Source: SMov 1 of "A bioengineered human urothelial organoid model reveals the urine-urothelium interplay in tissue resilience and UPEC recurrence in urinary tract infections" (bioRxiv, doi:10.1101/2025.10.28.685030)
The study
The authors seed primary human bladder epithelial cells (H-6215, female donors) into a bladder-shaped, perfusable channel laser-cut into a type I collagen hydrogel inside a PDMS microfluidic device. They use the model to study how urine composition, bladder tissue, uropathogenic E. coli and antibiotics interact.

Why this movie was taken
It is part of the basic description of the model. It appears to be label-free transmitted-light imaging, in greyscale with no fluorescent marker; the imaging settings for this movie are not stated. The single view shows the wide central part of the channel with narrower channel on the left and right, and hydrogel outside. A day label is printed at top left, from Day 1 to Day 15. The interval between frames is not stated, and it is unsure whether time runs evenly or whether focus changes. According to the methods, lumen and side reservoirs hold epithelial culture medium until day 15, with synthetic urine added to the lumen only from day 16. No bacteria or drug are mentioned for this movie. Scale bar 50 µm.

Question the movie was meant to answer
What do the seeded cells do in the channel over the culture period, and how does the appearance of the wall and lumen compare between days?

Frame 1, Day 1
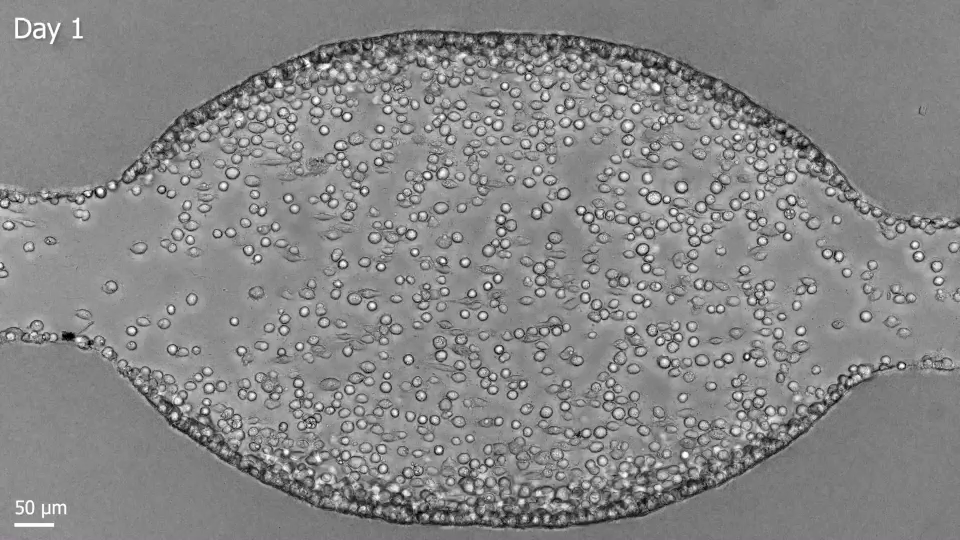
The bladder wall is lined by urothelium, a stratified epithelium in which basal cells grip the matrix and divide, intermediate cells lie above them, and large umbrella cells face the urine and seal it off with tight junctions and uroplakin plaques. This model tries to rebuild that lining from human bladder epithelial cells in a perfusable, bladder-shaped channel cut into collagen I, which stands in for the stroma. The movie asks whether scattered cells can cover the collagen and build a layered wall over 15 days in epithelial medium, before any urine is added.

On Day 1 the cells are in the attachment phase and have not yet formed an epithelium. Most are still round and refractile, about 10–20 µm across, singly or in small clumps with bare matrix between them. A minority have flattened into spindles or ovals, so integrin-based adhesion to collagen has probably begun. Cells crowd along the curved side walls, where the view is partly edge-on, so the dark rim probably reflects overlapping cells rather than true stratification. The narrow channels carry fewer cells, and a few granular or shrunken cells may be dying after seeding. The hydrogel outside looks free of cells, so the cells are confined to the lumen.

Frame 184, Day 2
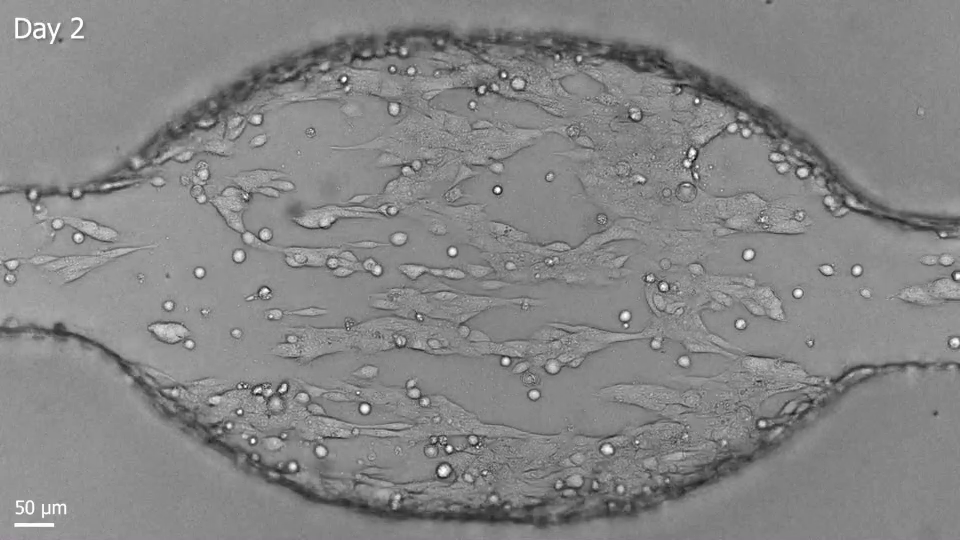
The urothelial cells have moved from attachment to spreading and are now joining into sheets. Most of the round cells seen on Day 1 flattened first, probably as integrins engaged collagen and actin-driven lamellipodia pushed outward. The spread cells then met and held together as strands and granular islands, presumably through E-cadherin junctions. As the islands gathered, bare collagen between them became more distinct, so the lining is still discontinuous, especially toward the narrow channels.

Alignment comes before joining: already on Day 1, while most cells are still separate, the first ones to spread stretch along the channel's long axis, and the strands inherit that direction. A cue acting on single cells is therefore more likely than tension within a sheet. Contact guidance by fine laser-cut grooves or aligned collagen could do this, and flow is another possibility. Along the side walls, separate beads flattened into a smoother band; its later blurred thickness may be focus and is not evidence of layering. Far fewer round cells remain: many spread, while others probably washed away. Those left could be unattached, dying or dividing, so proliferation cannot be judged yet.

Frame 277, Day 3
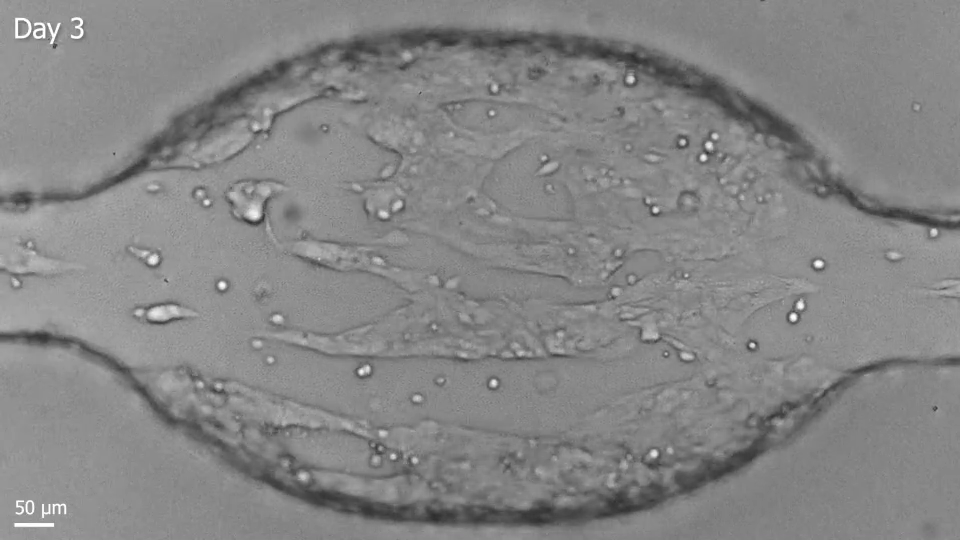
The urothelial cells are consolidating into larger cohesive sheets faster than they are covering new collagen. Ragged strands in the middle of the bladder merged into broad patches, while cells along both side walls joined into wide marginal sheets. The sheets now have smooth, often concave edges, suggesting that cadherin junctions are linking the cells and that actomyosin tension is pulling along the margin. Single cells are harder to pick out, which fits tighter packing, although softer focus contributes.

Cells outside the sheets behave differently. Near one narrow channel, a stretched strand gathered into a compact clump with a trailing process. Beside it, a flattened body balled up and then spread again as a spindle. It was roughly 35–40 µm across when round and stayed that way for about eight hours, if the day labels are evenly spaced, then lengthened again without splitting in two. That is too large and too slow for ordinary mitotic rounding, so it is probably a small cluster contracting and re-adhering. This pulling together helps keep the collagen there bare. Fewer loose round cells remain, but whether they joined the sheets or washed away is mostly unclear, so growth is still unproven.

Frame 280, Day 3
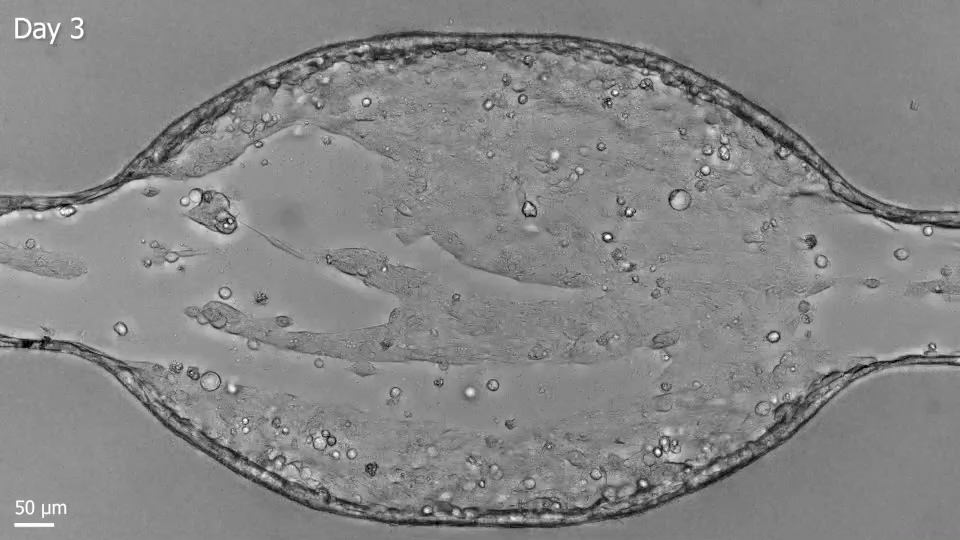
The urothelial sheets are now closing collagen gaps as well as consolidating. An open window about 100 µm across inside the upper sheet and another along the lower margin have filled in, and the upper marginal sheet has advanced some tens of micrometres onto bare matrix. All of this appears in a single step between images that otherwise change slowly, so the recording was probably interrupted here and no closure speed can be read. Gaps ringed by cells probably close first because cells can crawl in from all sides. The broad area toward one narrow channel stays open, as does a long strip between the central and lower sheets.

Outside the sheets, the compact clump is still tethered to a neighbouring strand by a taut, thin process, consistent with tension between them. The spindle-shaped cluster is no longer at its site. The central tongue now reaches almost to that place and ends in a clump of rounded cells, so the cluster probably joined it.

Sharper focus shows lined side walls with rounded cells along them, but not proven layers. It also reveals many round bodies on the sheets, so the apparent loss of loose cells noted earlier was partly a focus effect. Dark, granular bodies are probably dying cells; clear spheres up to about 25 µm may be swollen or shed cells.

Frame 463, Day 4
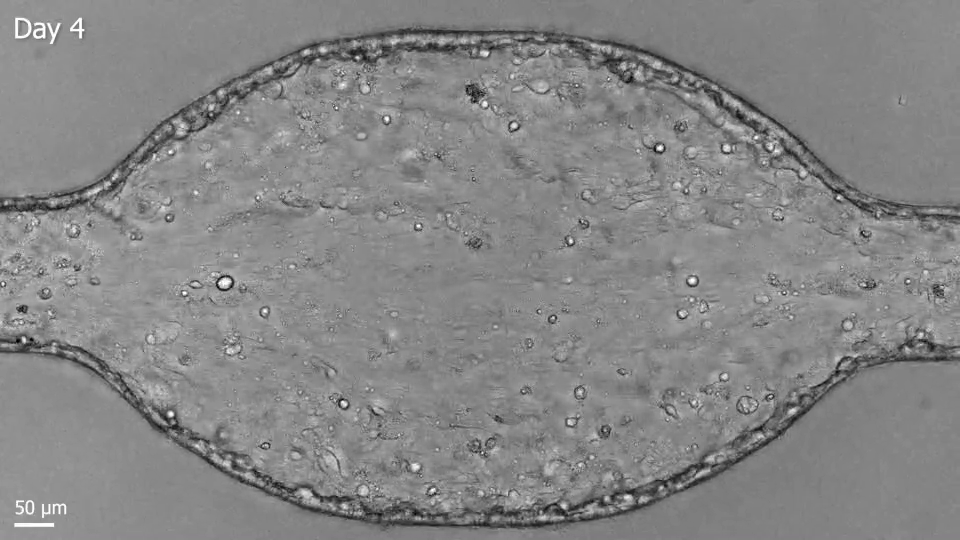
The urothelial sheets have merged, and no bare collagen is visible in the bladder or in the narrow channels within view. The strip between the central and lower sheets narrowed through Day 3 and zipped shut in the first part of Day 4, at about the time the far narrow channel was covered. The opening toward the other narrow channel split in two as sheets from both side walls, the central tongue and an island in the channel converged. A rounded window beside the wall closed next, and a slit inside the channel closed last, probably about two-thirds of the way through Day 4. The tongue's tip barely moved until these sheets met it, so lateral advance did much of the work. The tethered clump flattened and joined the upper sheet, so its pulling-together was reversible.

The window kept a smooth, concave edge while shrinking. In other epithelia, concave edges favour purse-string contraction and convex ones favour lamellipodial crawling [PMC12527913], so actomyosin tension probably helped here alongside crawling. Gaining this much area without tearing elsewhere makes division more likely, but spreading and migration from outside the view could also contribute.

Rounded cells now line the side walls more continuously, though layering remains unproven. Round and granular bodies persist over the sheet, probably shed or dying cells. One focal view cannot show whether both floor and roof are covered, or whether the barrier is tight.

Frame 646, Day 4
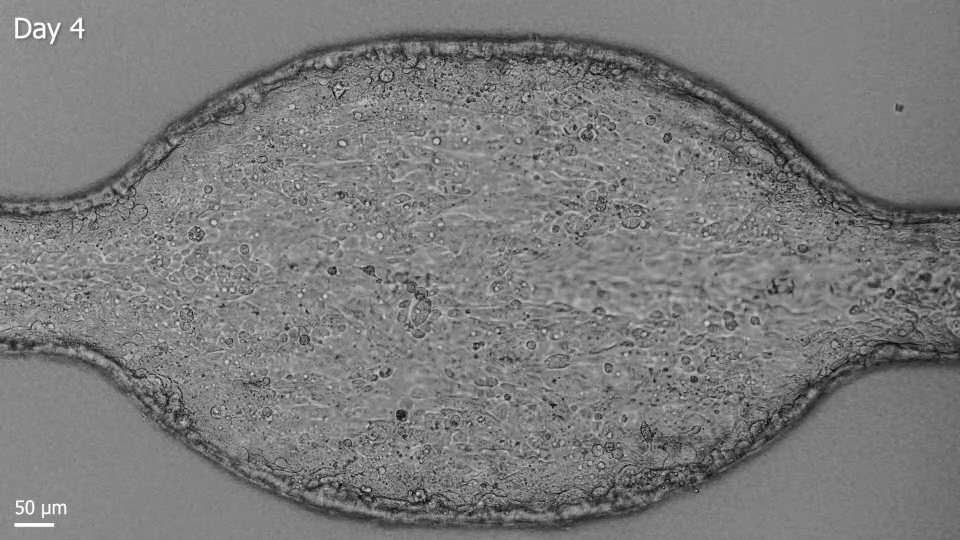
The urothelium appears as a continuous carpet of tightly packed, mostly elongated cells across the bladder and into both narrow channels, with no bare collagen visible. Continuous recording has stopped, and the view now moves through depth on Day 4, out from the carpet until it blurs and then back. The dark bodies and the central clump keep their places throughout this sweep, but they do not match those on the sheet earlier in Day 4. Either time passed and the loose cells were replaced, or this is a different depth or face. The denser look therefore cannot be read as new growth.

The depth change itself is informative. The side walls are sharpest at a level where the central cells blur, whereas cell outlines are sharp here and the walls soften. This fits cells lining a floor or roof around an open lumen rather than filling it, though only one covered face is resolved.

The cells still align with the channel axis, as they have since they first spread. Round, vacuole-like and granular bodies persist, probably shed, swollen or dying cells. The thick marginal bands suggest crowding or overlap, but focus prevents any claim of new layering, division or umbrella-cell differentiation.

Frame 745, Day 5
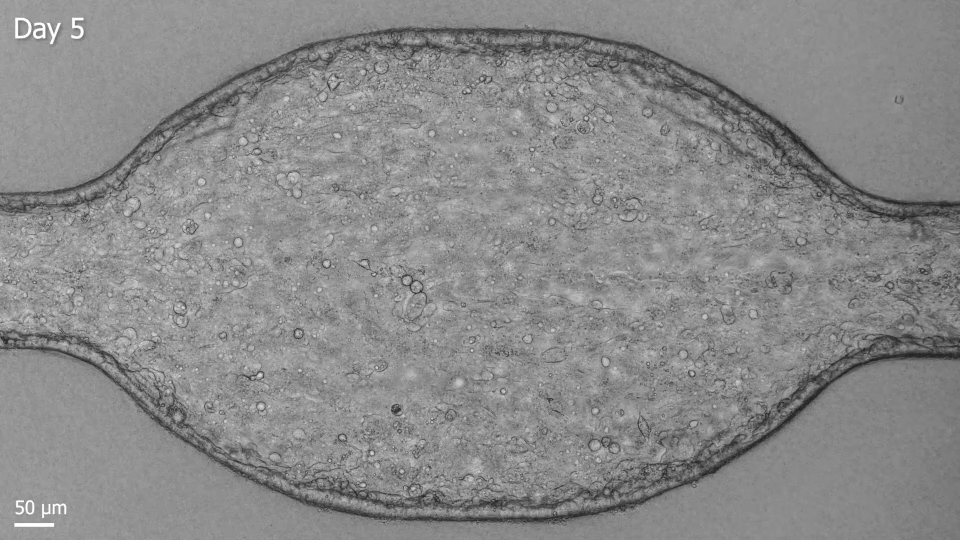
The urothelium is maintaining a closed lining, with no collagen gap reopening in the bladder or the visible narrow channels. The cavity keeps nearly the same width and outline, so the cells are not measurably shrinking the collagen by pulling on it.

The side-wall lining now resolves as a nearly continuous band, roughly 20 µm thick, between a smooth matrix edge and an uneven cell surface. This would fit one or two cell layers. It is about as thick as the band along the walls on Days 3 and 4, so the cleaner look, which arrives abruptly with a focus change, is not thickening. Short ridges just inside the upper wall could be folds or overlapping sheet edges.

Many round bodies keep their positions, including the central clump, a granular sphere and a dark granular cell. They are therefore probably attached to or embedded in the epithelium, which weakens the idea that most are loose, shed cells. Clear ones may be swollen cells or vacuoles; the persistent dark one is probably dying. Division and umbrella-cell maturation cannot be judged here.

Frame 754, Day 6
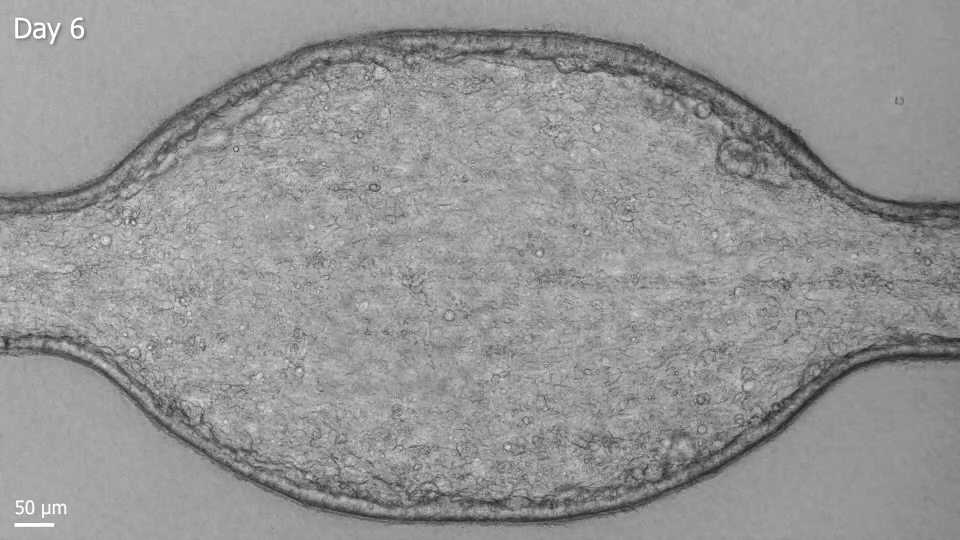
The urothelium is remodelling while staying closed: no collagen is exposed and the cavity keeps its outline. Far fewer round bodies remain on Day 6. The dark granular cell and the central clump, which lasted from Day 4 into Day 5, are both gone. Any faint trace of them here comes from one day's image fading into the next. The lining has probably extruded or reabsorbed these cells, or medium exchange washed them away, although focus may hide some. My earlier reading that most were firmly embedded now looks too strong.

Along one shoulder of the bladder, the loose ridge inside the wall has given way to a rounded structure about 60 µm across, with a curved rim and smaller bodies inside. The sheet edge may have contracted and rolled up, but a fluid-filled blister or a cell cluster is possible. It appears across the jump between single daily images, so how it formed cannot be read.

The upper wall's inner cell edge now lies about 30 µm from the matrix, against roughly 20 µm on Day 5. This is suggestive of thickening or multilayering, but focus or tilt could mimic it.

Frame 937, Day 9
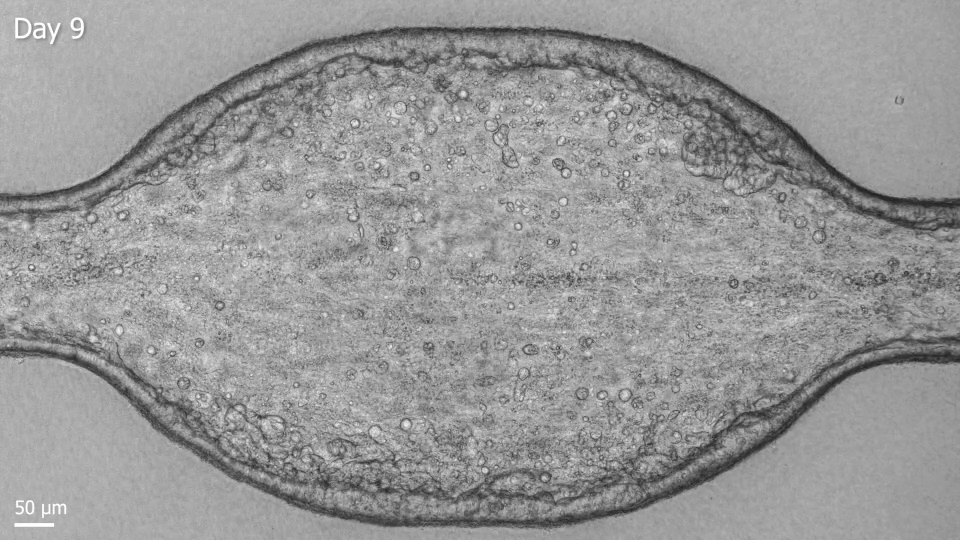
The urothelium is now probably building layers. Along both sides of the bladder, the cell band widens inward from about 30 µm on Days 6 and 7 to roughly 40–45 µm on Day 9, while the outer matrix edge barely moves. Because this persists across successive daily images, it strengthens the case for true thickening. Basal cell division, with daughters displaced toward the lumen, is the likely cause, although folding and crowding may contribute.

The rounded structure on the shoulder gained a second, smaller lobe by Day 7 and is a cobbled mass about 120 µm long on Days 8 and 9. This favours a growing cell cluster over the simple blister or rolled edge I considered earlier; growth could come from division or recruitment. It is not unique: from Day 8 a cobbled ridge also builds on the diagonally opposite flank, and smaller bulges roughen the rest of the lower wall.

Round bodies become numerous again from Day 8, mostly at new positions between days. They are probably shed or swollen cells, as expected where a crowded epithelium balances production with exfoliation. Umbrella-cell identity remains unproven.

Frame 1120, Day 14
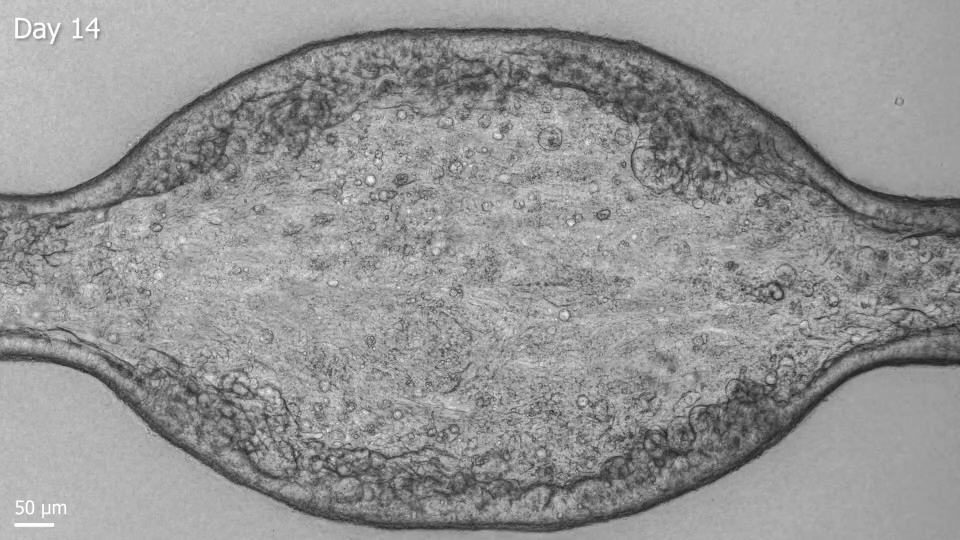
The urothelium is still building inward, and the case for multilayering along the side walls is now strong. The cell band widens stepwise, to about 55–60 µm on Day 10, 60–80 µm on Day 12 and roughly 80–100 µm on Day 14 over much of the upper wall and the lower flanks. The matrix edge shifts outward by no more than about 10 µm, so cells are accumulating mainly into the lumen. The band also darkens and becomes lobed, as expected from stacked, light-scattering cells. Continued division is the likely source. Normal urothelium has only three to seven cell layers [PMC5775255], so a band this wide probably also includes folds, mounds or a tilted wall.

Thickening is greatest on the curved flanks; concave curvature or low flow there could favour it. Layering on the floor or roof cannot be measured face-on. Folded sheets also appear in both narrow channels.

The shoulder mass merges with the thickened wall, becomes rosette-like by Day 12, and carries a smooth-rimmed lobe about 70 µm across by Day 14. The lobe could be a fluid-filled cyst or a rounded bulge of cells. The cobbled ridge on the diagonally opposite flank has grown into a comparable mound with curved rims. Overgrowth is therefore a general habit of the flanks. Fewer round bodies remain, at changing sites, consistent with continuing shedding.

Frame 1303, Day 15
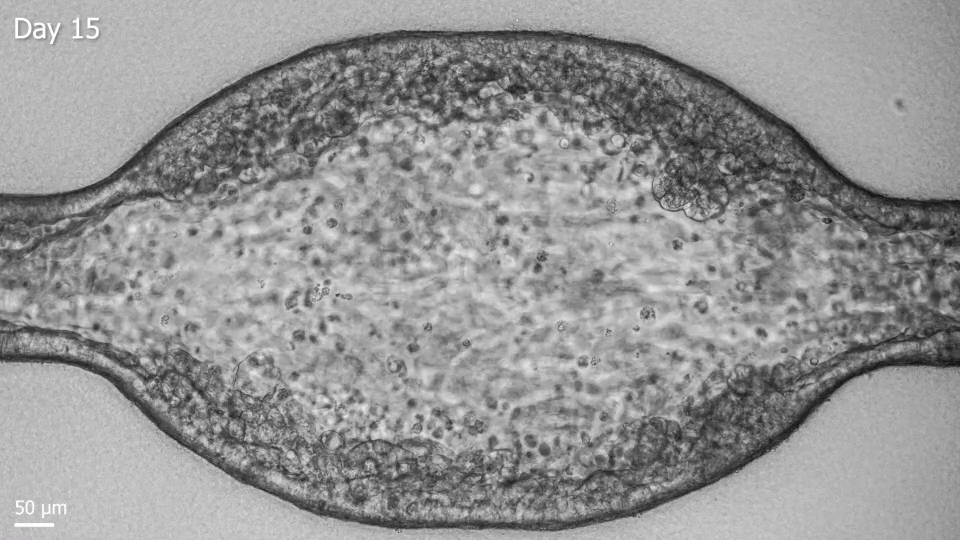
The urothelium ends the culture as a closed, thick-walled lining around a lumen that is still open. From Day 14 to Day 15 the upper wall band fills in to roughly 100 µm and becomes more even, while the matrix edge barely moves, so there may be modest further layering. Most of the change within Day 15 is a refocus to another depth, which itself adds apparent wall thickness.

At the final depth the wall's lobed inner edge is sharp while the face-on carpet blurs. The side layers therefore extend well away from the carpet into the channel's height, with no solid tissue filling its centre. Round and granular bodies sharpen at different depths, so many probably sit above the carpet as shed or dying cells; their darker look reflects focus, not a burst of death.

The shoulder mass remains, about 90 µm across with a scalloped outline. The smooth rim seen on Day 14 looks like one of its lobes rather than a vesicle that has burst. Collapse of a cyst is therefore not shown, and a lobed mound of cells is the simpler reading, though fluid inside the lobes cannot be excluded. Umbrella cells and barrier function remain unproven before urine.

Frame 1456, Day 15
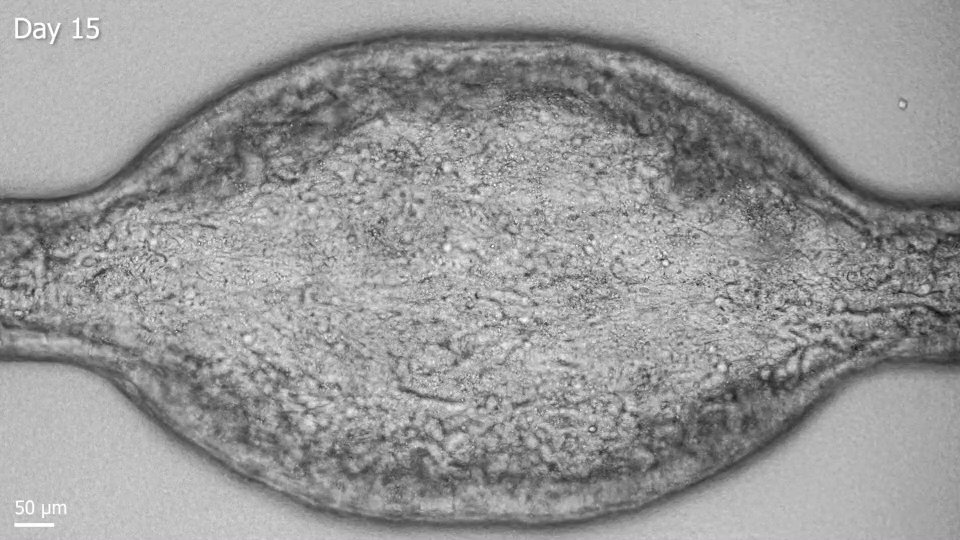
The urothelium shows no clear biological change over this interval. The image steps through depth within Day 15, which reveals how the finished lining is arranged. First the lobed side walls and shoulder rosette are sharp, then the round bodies, then a continuous face-on carpet while the walls blur. The rosette therefore projects from the wall into the lumen, clear of the carpet, and many round bodies lie on or just above the carpet. This supports the view that these are shed, dying or swollen cells. They turn from dark to bright through focus, so their darkness is no guide to viability.

The carpet has fine streaks converging on the narrow channels, so the early axial alignment persists. Short, curved ridges, strongest near the channels, are probably folds from crowding in a confined space. No collagen gap is visible. The focus turns back near the start of this interval, returns through the depths already seen on Day 15 and then goes a little further. This is therefore the same face seen earlier that day, and cover of the opposite face is not tested.

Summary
Urothelium forms its lining by attachment, spreading, cell–cell joining, growth and shedding. Here human bladder epithelial cells did the early steps on collagen within days. On Day 1 most were round and scattered, densest along the side walls, and the first to spread already stretched along the channel. By Day 2 they had joined into strands and islands, probably through integrin and cadherin adhesion. On Day 3 these became cohesive, smooth-edged sheets that advanced over bare collagen, and a tethered clump showed tension between them. The last visible gap, a slit in one narrow channel, closed on Day 4 and none reopened. From about Day 6 the lining built inward: the side-wall band widened from roughly 20 µm on Day 5, much as on Days 3 and 4, to 30 µm on Day 6, 40–45 µm on Day 9 and 80–100 µm or slightly more by Days 14–15. The matrix edge shifted outward by no more than about 10 µm, so cells probably accumulated by division and stratification. Round and granular bodies came and went, consistent with continuing exfoliation. The lumen appeared to remain open.

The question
The movie answers this partly. It clearly shows seeded cells attaching, spreading, joining and covering the visible collagen, with closure on Day 4. Cell movement is recorded only up to Day 4, with a probable interruption on Day 3. Days 5 to 15 are single daily images faded into one another, and the other changes on Days 4 and 15 are sweeps through depth that turn back on themselves. Comparison of Days 5, 9 and 15 strongly suggests a thicker, more lobed side wall, while the lumen changes from sparsely seeded to carpeted and narrowed at its sides. Focus, tilted walls and folding make the widths approximate, and the last Day 15 frames are focused on the carpet, so their wall is blurred. The movie does not show cell-layer number, division, cover of both floor and roof, umbrella-cell differentiation or barrier tightness. A companion three-dimensional fluorescence movie of a mini-bladder shows cells on both faces and the side walls around a hollow lumen, with ragged mounds on the walls; whether it is this device or the same day is unknown.

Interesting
1. The carpet's axial alignment begins with single spreading cells on Day 1 and persists to Day 15. It could reflect contact guidance by laser-cut grooves or collagen fibres, or flow; because it precedes cell joining, sheet tension is less likely to start it. I am confident of the alignment but not its cause. Rotating the cutting direction, imaging fibres by second-harmonic microscopy and culturing without flow would separate these.

2. One shoulder grew a local mass: rounded on Day 6, two-lobed on Day 7, cobbled by Day 8, rosette-like on Day 12 and scalloped on Day 15. A similar mound grew on the diagonally opposite flank from Day 8. They could be hyperplastic folds, cell clusters or cysts. I am confident that they grew, but unsure what they are. Confocal stacks with Ki-67, E-cadherin and ZO-1, across replicate devices, would test this.

3. The lining thickens without visible collagen contraction or invasion, most strongly on the curved flanks, and the band ends wider than the three to seven layers of normal urothelium [PMC5775255] would suggest. Curvature, low shear or initial crowding might favour stratification there, with folds and wall tilt adding width. I am moderately sure of the pattern and unsure of its cause. Straight and curved channels with controlled seeding and flow, EdU labelling and p63, KRT5 and uroplakin staining would test it.

